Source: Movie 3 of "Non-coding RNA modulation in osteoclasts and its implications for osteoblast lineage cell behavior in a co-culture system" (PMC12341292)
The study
The authors transfect mature human osteoclasts (OCs, from blood monocytes) with DLEU1 siRNA, miR-16 mimic or controls, then culture them with untransfected primary human osteoblast lineage cells (OBs) on bovine cortical bone slices, without serum or added RANKL.

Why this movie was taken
It is part of the basic description of the co-culture. Confocal time-lapse, 10x objective, about 20 µm optical depth. Green: OBs labelled with Vybrant DiO before seeding. Red: rhodamine-stained bone surface; resorbed areas appear black. Cyan: presumably SiR-actin (F-actin), added with the OCs; the display colour is not stated. Single panel; a white arrow marks a site that is not explained. Recordings lasted up to 72 h at about 31.4 min per frame; the span of this clip, its transfection condition and scale are not given.

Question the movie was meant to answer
How do the two cell types behave over time in relation to each other and the bone surface?

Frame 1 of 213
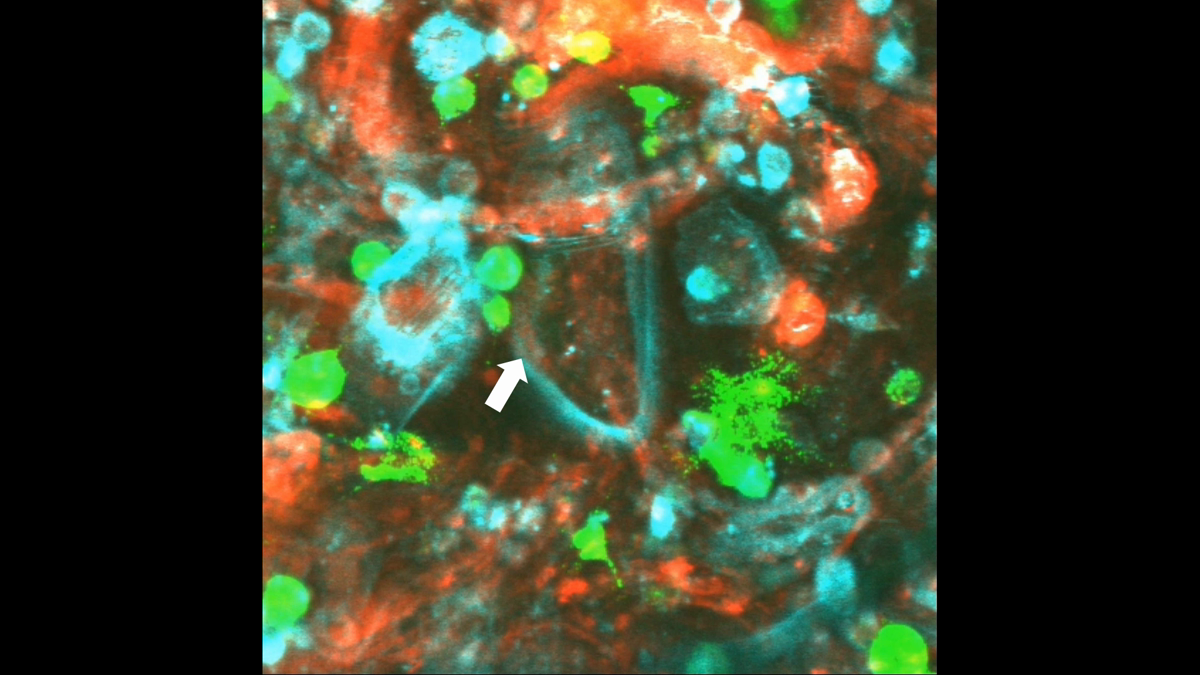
Human osteoclasts and osteoblast lineage cells share a slice of cortical bone here, a reduced version of the remodelling site where one removes matrix and the other rebuilds it. Osteoclasts are multinucleated; in other studies they seal onto bone with an actin ring, then secrete acid and cathepsin K beneath it, making round pits when stationary or long trenches when they resorb while moving. Osteoblast lineage cells can supply RANKL, which may matter because none is added. The movie probes how the two cell types move, touch and affect resorption.

Resorption has probably already begun, since dark areas with little rhodamine lie between stained ridges of surviving surface, though uneven relief or focus could also darken them. At the arrow, a large, thinly spread cell, probably an osteoclast, is framed by thick F-actin bands; their straight sides and sharp corner suggest tension between anchor points more than a closed sealing ring. Its neighbour has dense actin around a paler centre, a better candidate for a resorbing cell. Many DiO-labelled osteoblast lineage cells are still round, probably newly seeded or poorly attached, and two touch that neighbour. Others are spreading, one with DiO in scattered puncta, probably membrane vesicles. Rounded rhodamine-bright bodies may be cells carrying ingested matrix.

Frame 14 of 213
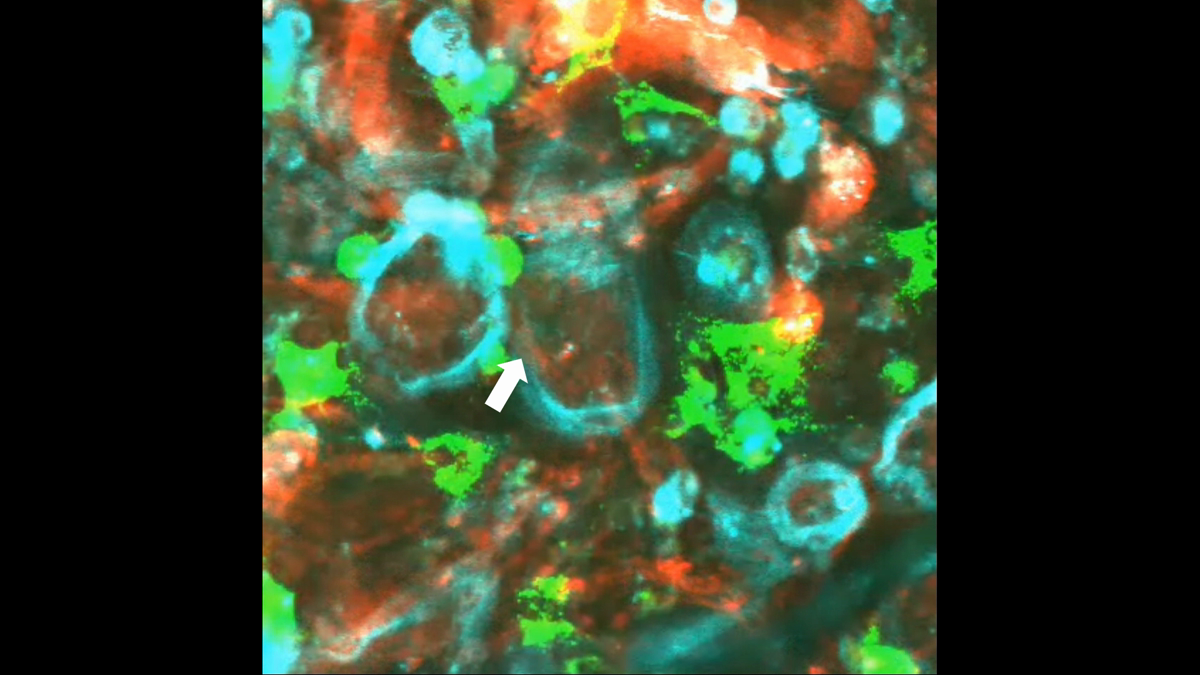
The osteoclasts are reorganising F-actin from patches and straight bands into rings and arcs, as expected of cells building or widening sealing zones. The arrowed cell's neighbour opens its dense actin into a broad ring, thickest on one side and thin or incomplete opposite. Beyond the arrowed cell, a diffusely stained cell assembles a compact ring, mostly late in the interval. In other osteoclast studies, such rings widen as podosomes form outside and disassemble inside, probably the process here. Rhodamine persists inside both rings, so ring assembly does not yet demonstrate resorption.

The arrowed cell's sharp corner rounds into a U-shaped arc while its straight upper fibres become diffuse; this weakens my reading of fixed tension anchors and makes a remodelling, still-open sealing belt more plausible.

Several osteoblast lineage cells attach and flatten. One extends DiO-rich membrane onto a rhodamine-bright body, while those beside the widened ring stay rounded in apparent contact; whether they signal to it is unknown.

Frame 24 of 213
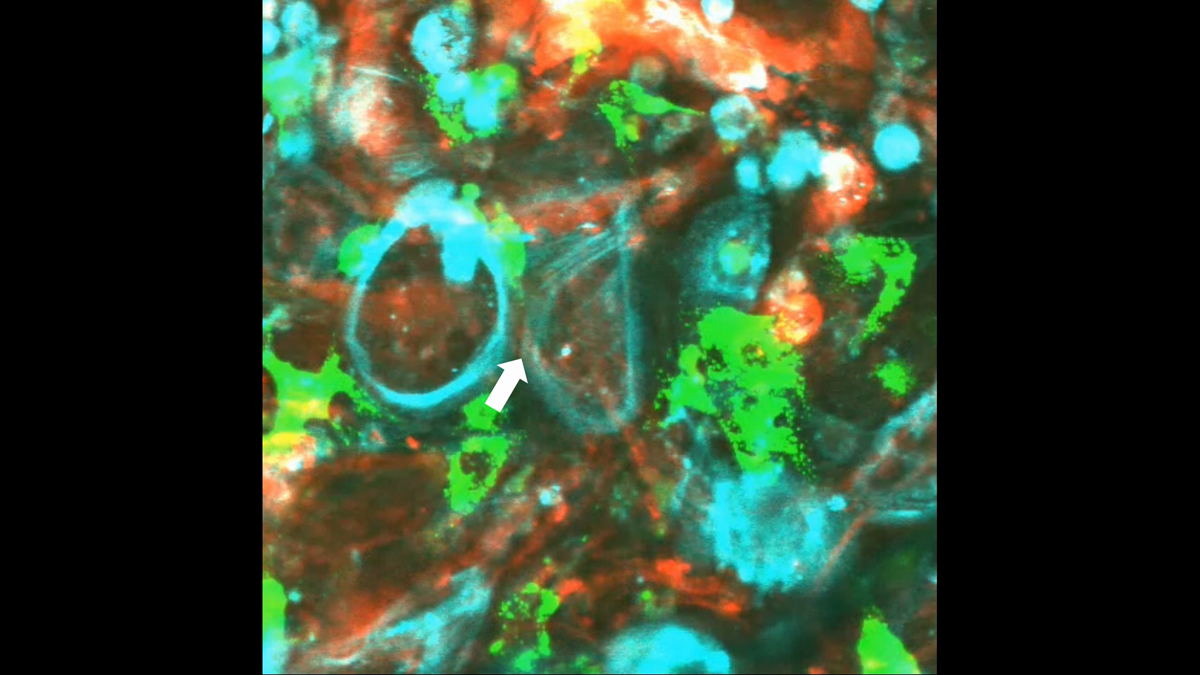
The osteoclasts' actin structures are now diverging. The arrowed cell's neighbour closes its ring into a narrower, almost continuous belt, except for a dense actin mass still bulging inward, consistent with a maturing sealing zone. Rhodamine persists inside, so clear excavation is not yet visible.

The compact-ring cell does the opposite: it abruptly loses its ring, gathers actin at one side, then spreads into a broad, ragged sheet that meets an osteoblast lineage cell. Resorbing osteoclasts elsewhere alternate sealing with migration, so this is probably ring disassembly for relocation. The osteoblast lineage cell also extends toward it, making the contact mutual; who attracts whom is unresolved. A small actin-rich neighbour becomes pointed and then indistinct; fusion is possible but not shown.

The arrowed cell's U-shaped arc fades as straight fibres re-form and converge on one corner, so my sealing-belt reading weakens and tension-bearing adhesion regains support. The osteoblast lineage cells beside the closed ring mostly remain rounded.

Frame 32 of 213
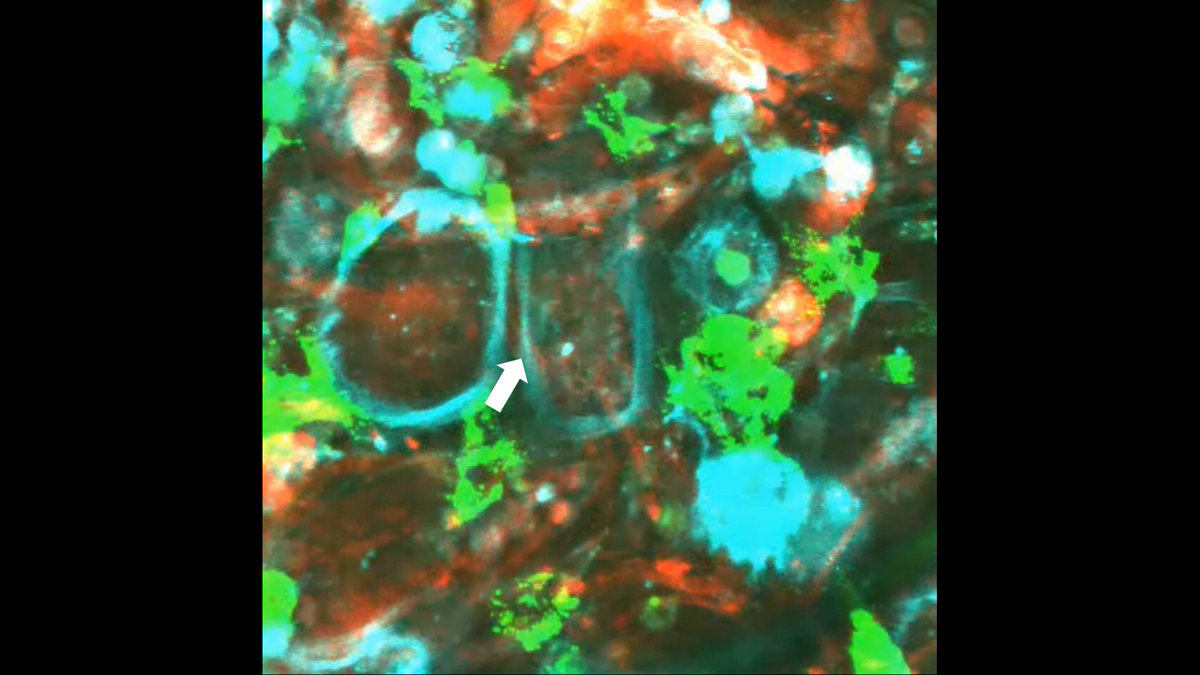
The arrowed cell's neighbour enlarges its actin belt, probably by adding podosomes outside and dismantling them inside. The belt advances on most sides as its inward actin mass shrinks toward the rim, then turns ragged on the side facing a spread osteoblast lineage cell, which may be a local break in the seal. Rhodamine persists centrally, so excavation remains unproven.

The arrowed cell loses its converging fibres early and rebuilds a broad, open U, one arm running parallel to the neighbour's belt across a narrow gap. It therefore seems to alternate between tension-bearing fibres and a belt; neither of my readings fits alone. Fusion of the two cells is not seen.

The compact-ring cell has not relocated as I suggested: its sheet condenses into a dense, spiky-edged body, consistent with contraction, while still touching the osteoblast lineage cell. Osteoblast lineage cells beside the large belt lose their roundness and elongate or flatten along it, suggesting firmer attachment.

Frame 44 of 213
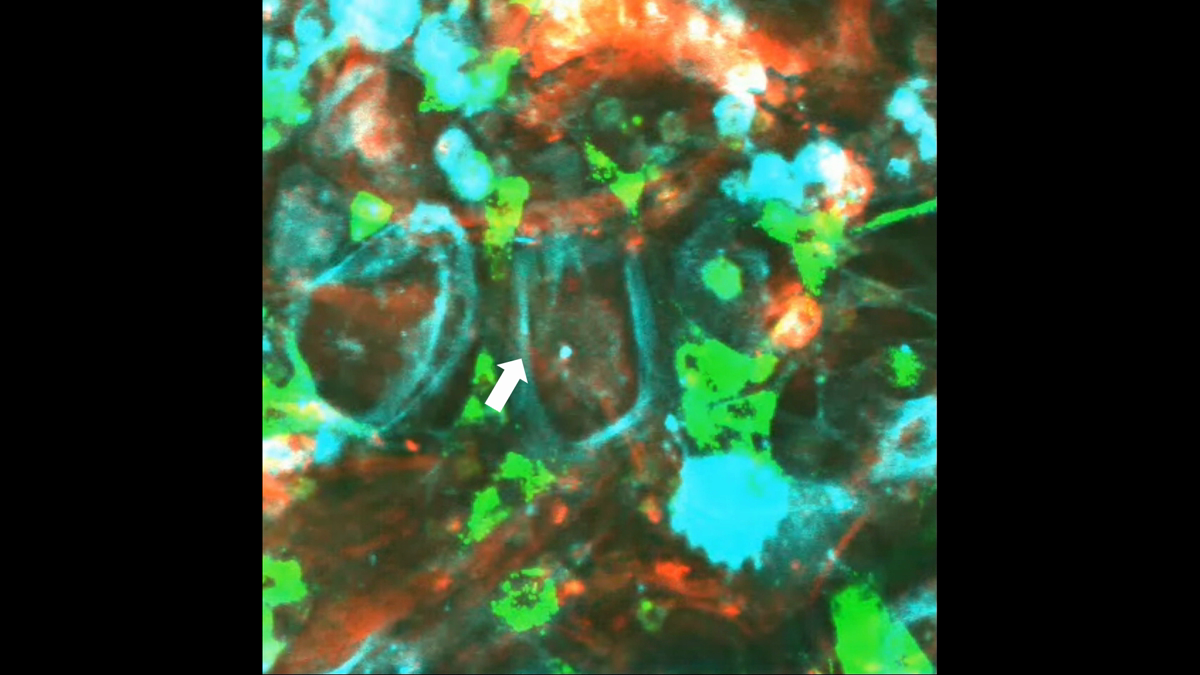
The arrowed cell's neighbour switches from enlarging its sealing zone to shifting it away from the arrowed cell. The belt holds its shape at first, loosens on the facing side, then pulls back quickly late in the interval and splits into several strands. Its far edge moves outward but loses its dense actin, so the cell is probably relocating with a weakened seal; partial detachment and contraction could look similar. The vacated strip is dark, but rhodamine was already low there, so resorption is not established.

Osteoblast lineage cells push DiO-rich extensions into the widening gap from both ends. They mostly enter as the osteoclast withdraws, so they are probably occupying freed surface, though pushing or repulsive signalling cannot be excluded.

The arrowed cell keeps its U-shaped belt while an actin patch at its open end fans into fibres, then fades, probably a failed attempt at closure. The compact, spiky cell stays in contact with its osteoblast lineage partner, which flattens into a more continuous sheet.

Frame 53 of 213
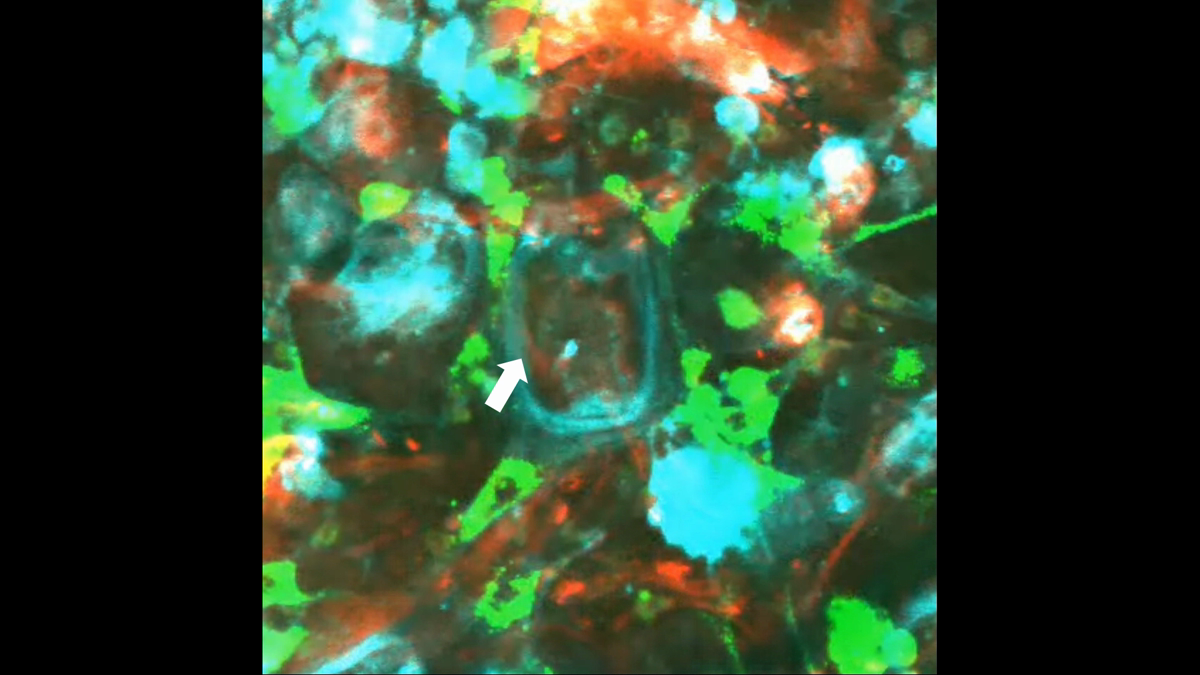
The arrowed cell's neighbour gives up its sealing zone: contraction and partial detachment, rather than the belt relocation I favoured, now fit better. Its strands first sweep inward across the floor while one end stays anchored beside an osteoblast lineage cell. That anchor then releases, and actin gathers abruptly into a dense, frayed mass toward the rhodamine-rich ridge, probably through podosome loss and actomyosin contraction. The exposed floor has a sharp edge following the former belt, but much of it was already dim: where actin leaves it uncovered, rhodamine falls only about 15% relative to nearby bone and stays about twice as bright as the dark hollow below. Shallow excavation is possible, since rhodamine reaches about 6 µm into similarly labelled bone (PMC5482982), but signal leaving with the cell could cause the same small drop.

The arrowed cell does the opposite, thickening the base of its U and curving actin in at the open end. The belt is now nearly closed, so closure may be delayed rather than failed; rhodamine persists inside.

Osteoblast lineage cells border the vacated surface without covering it; one below the arrowed cell elongates into a flattened spindle.

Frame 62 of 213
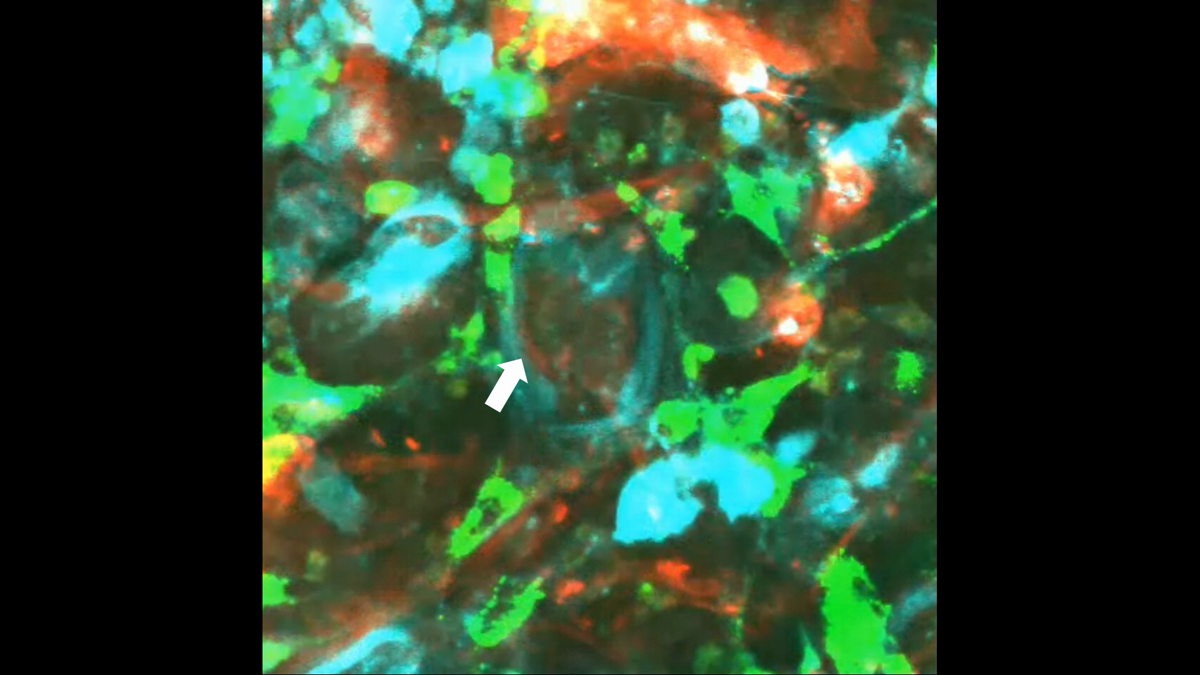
The arrowed osteoclast fails to close its actin belt and starts dismantling it, so my suggestion that closure was only delayed looks wrong. The base of the U first tightens into straight fibres converging on one corner, then loses its far end and fades, while actin at the open end sharpens into a spike and weakens. Podosomes have probably given way to contractile bundles whose anchorage then failed. Rhodamine persists inside, so this attempt leaves no clear pit.

Its collapsed neighbour reorganises its actin mass into an elongated body with a small loop beside the ridge. This may be a new, smaller sealing ring, or a contracted remnant; the vacated surface stays dark and largely uncovered.

The spiky osteoclast stops being compact: it spreads away from its osteoblast lineage partners, then abruptly becomes two connected lobes around a notch. Uneven edge retraction during migration is likely; fission is not shown. One partner, still touching it, polarises and extends a broad process away, so both cells are now motile without losing contact.

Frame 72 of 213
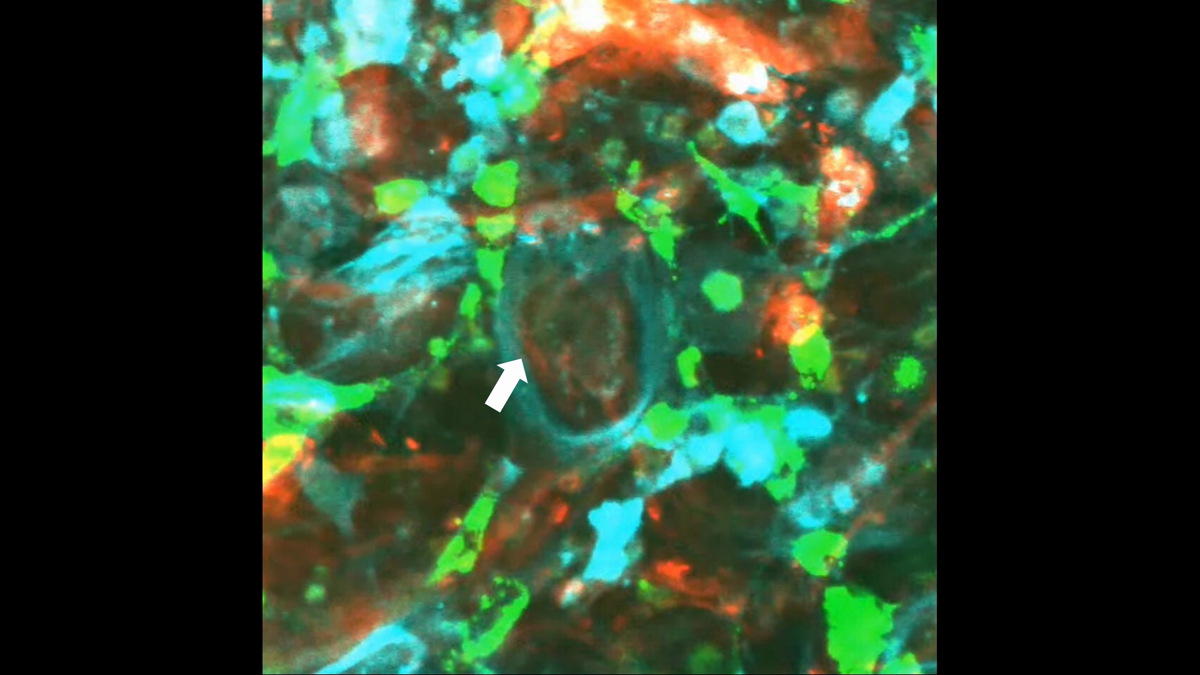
The compact, spiky osteoclast now appears to be dividing without mitosis, so the two lobes I attributed to uneven retraction are probably a fission in progress. One lobe migrates away while the bridge between them stretches and thins to a faint strand that does not clearly part, so the two actin-rich bodies may still be one cell. In other live imaging, osteoclast compartments joined by thin bridges move apart in this way before they separate (PMC3349023); two closely apposed cells parting would look similar without a membrane or nuclear marker.

The arrowed osteoclast reverses its dismantling: its inner spike disappears early, then the belt smooths and its rounded base strengthens, leaving mainly the ridge-facing end diffuse. It is probably rebuilding podosomes along the same perimeter, still without clear loss of rhodamine inside.

Its collapsed neighbour loses the small loop and respreads as parallel actin cables over part of the vacated surface, favouring a contracted remnant over a new sealing ring.

The osteoblast lineage partner's extended process rounds up and detaches from the cluster, probably as a separate cell leaving it, and contacts a rhodamine-bright body.

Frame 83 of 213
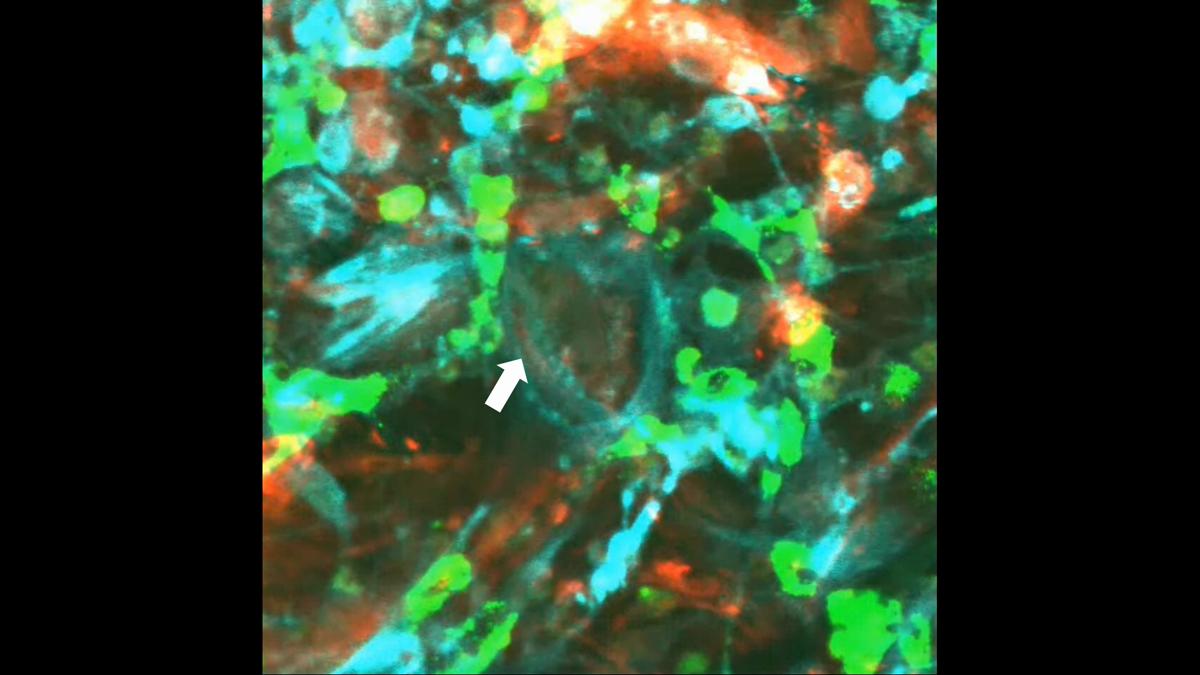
The spiky osteoclast is still joined: the faint strand between its two bodies thickens early in the interval into a strong actin-rich bridge, persists for a while, then thins late into a beaded, nearly broken strand. Repeated stretching by bodies pulling apart, with actin flowing back into the bridge, probably explains this better than a single clean cut; re-contact between two separate cells, or a bridge briefly out of focus, remains possible. DiO-labelled partners stay on the larger body, but one fragment breaks from their sheet.

The arrowed osteoclast's rebuilt belt does not last. The arrow-side wall turns diffuse and shifts inward and the rounded base narrows to a ragged point, while the opposite wall persists and gains actin on its outer edge. Podosomes are probably being lost unevenly; rhodamine dims inside, but overlying actin could veil it.

Its collapsed neighbour gathers its parallel cables into a dense mass with prongs pointing away from the ridge, consistent with contraction against remaining anchors rather than a new sealing ring.

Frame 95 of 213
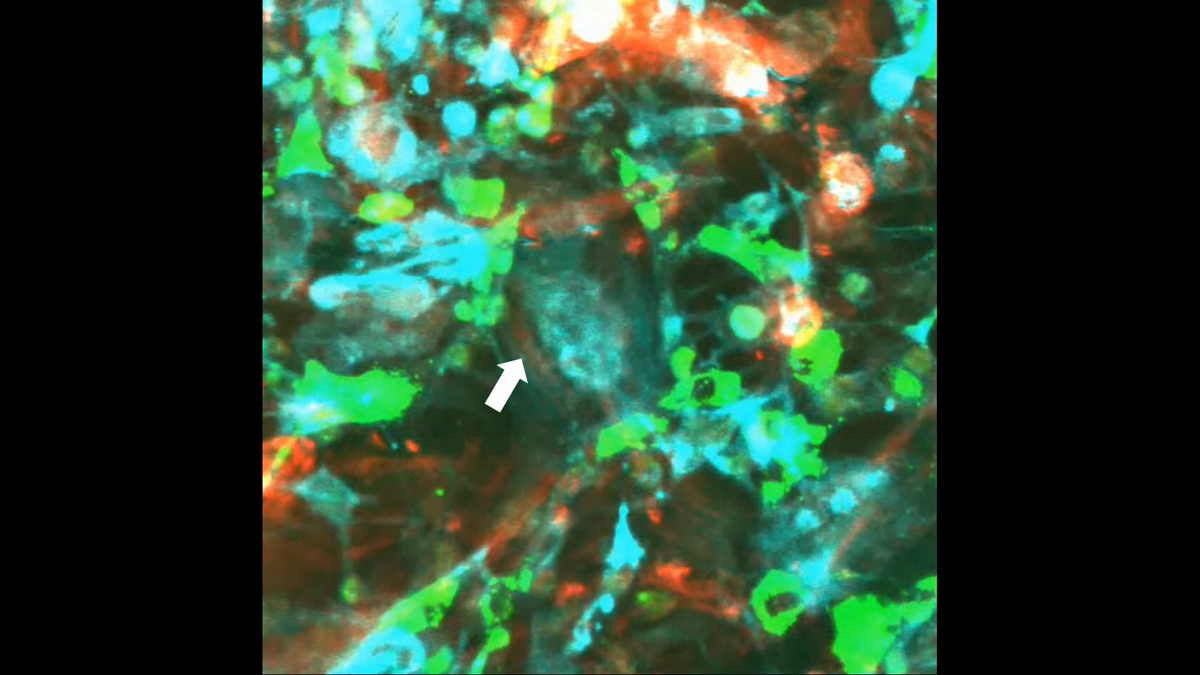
The arrowed osteoclast abandons its peripheral belt and gathers F-actin inward. Its opposite wall stays dense at first and the base briefly looks rounder, but then the wall broadens toward the interior, and late in the interval a diffuse central patch replaces the belt. Sealing-zone podosomes have probably dispersed into the cell's interior, as when osteoclasts elsewhere leave a resorbing state; retraction off the bone would look similar. The patch now veils rhodamine inside, so resorption cannot be judged.

Its collapsed neighbour moves actin toward the DiO-labelled osteoblast lineage cells between the two osteoclasts, forming thick fingers that abut them. The osteoblast lineage column loosens as the fingers arrive, and one cell points a process along the ridge. Traction or crowding could explain this; signalling is not shown.

The spiky osteoclast's bridge fails early and does not re-form. The smaller body keeps a tapered tip toward its former partner, but its far end breaks into beads and its continuous actin-rich area halves by the end of the interval. Separation now looks complete, yet the smaller body may not be a healthy daughter: in other work some fission products hold apoptotic nuclei (PMC3349023), and a retracting tail, or strands out of focus, could look similar.

